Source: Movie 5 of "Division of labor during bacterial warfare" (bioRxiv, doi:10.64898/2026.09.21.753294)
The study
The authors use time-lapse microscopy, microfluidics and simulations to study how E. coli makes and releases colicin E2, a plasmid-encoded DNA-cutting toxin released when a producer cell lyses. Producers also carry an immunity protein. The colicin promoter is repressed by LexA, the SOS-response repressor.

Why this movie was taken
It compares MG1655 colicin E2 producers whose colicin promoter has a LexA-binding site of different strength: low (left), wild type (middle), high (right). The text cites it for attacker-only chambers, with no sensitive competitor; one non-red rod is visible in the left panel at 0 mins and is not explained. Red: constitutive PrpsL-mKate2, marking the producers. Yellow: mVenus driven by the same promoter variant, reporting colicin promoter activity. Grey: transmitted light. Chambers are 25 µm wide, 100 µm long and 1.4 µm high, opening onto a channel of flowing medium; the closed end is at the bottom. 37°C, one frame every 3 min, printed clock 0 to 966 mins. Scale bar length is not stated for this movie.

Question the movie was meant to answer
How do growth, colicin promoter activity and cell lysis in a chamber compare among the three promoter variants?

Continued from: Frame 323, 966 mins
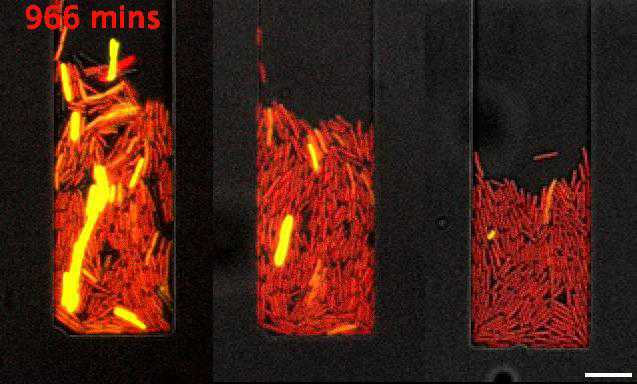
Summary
LexA represses the colicin promoter; from other work, SOS damage removes LexA, and producers then make colicin with its immunity protein and a lysis protein that kills the cell. At 0 mins, one or two founders per chamber were mKate2-positive with no clear mVenus. All three populations reached roughly a hundred cells by 138 mins, growing at similar rates. Low-strength producers leaked faintly from about 12 mins and clearly from 42 mins, with many weakly leaky cells and a few strong firers. Their first clear lysis came at 198–201 mins, with bursts at 414–426 and 624–633 mins, while sisters kept replacing the losses. Wild-type producers fired sporadically, with lysis at 246–255 and 756–762 mins, filaments at 303–333 and 459–510 mins, and a broad episode at 636–717 mins, after which most dimmed. High-strength producers stayed mostly silent, apart from occasional filaments or bright cells, one probable lysis at 618–633 mins and a branched cell from 717 mins. Neighbours survived nearby lyses, consistent with immunity. Growth continually pushed cells toward the channel, often carrying intact producers out.

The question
The movie answers this partly. Promoter activity is ordered: from 180 mins the typical mVenus-positive share of cell area is about 37% in low-strength, 3% in wild type and under 1% in high-strength, and a strongly bright cell is present always, in about half of frames and in under a third. A few long, swollen high-strength producers still make its average strongly bright area similar to wild type, so binding strength mainly sets how often cells fire. Visible lysis follows the same order, but less securely, because several disappearances could be washout; the best examples are 195–201, 525–528 and 930–933 mins (low), 246–255 and 756–762 mins (wild type) and 618–633 mins (high, probable). Growth cannot be ranked. The high-strength front usually sits lowest despite the least firing, yet it filled the field at 903–915 mins while long cells spanned the chamber, then lost nearly half its cells in 6 min. Occupied area therefore reflects outflow as much as growth. With one chamber per variant and unequal founders, rates need replicates and lineage counts.

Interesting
First, firing is often survivable. A wild-type producer visibly divided while bright (663–675 mins) and its cluster dimmed; other induced cells divided and dimmed at 534–606 mins, and the rear of a high-strength filament did so at 549–573 mins. Commitment to lysis may therefore come after promoter activation. In other work CsrA blocks lysis-gene translation and delays colicin E2 release (PMC5916893), which could create this window. I am fairly confident of the dimming, less so of every lineage. Faster imaging with lineage tracking and a lysis-protein reporter would test it.

Second, high-strength filaments can lengthen with only moderate or weak mVenus (507–546 and 816–930 mins), yet other cells become intensely bright (159–249 and 561–573 mins). The brightest filament nearly stopped elongating, near 45 µm, as its mVenus stayed high. Tight LexA binding may delay or rarely permit colicin expression after SOS starts, without capping its strength. This is moderately likely; a sulA reporter in the same cells, with graded mitomycin C, would test it.

Third, long producers are often expelled intact (249–252, 510–513 and 954–957 mins), so some toxin may be released away from sisters. Expulsion is likely, but its consequence is a guess. Imaging the channel, comparing flow rates and placing sensitive cells downstream would test it.

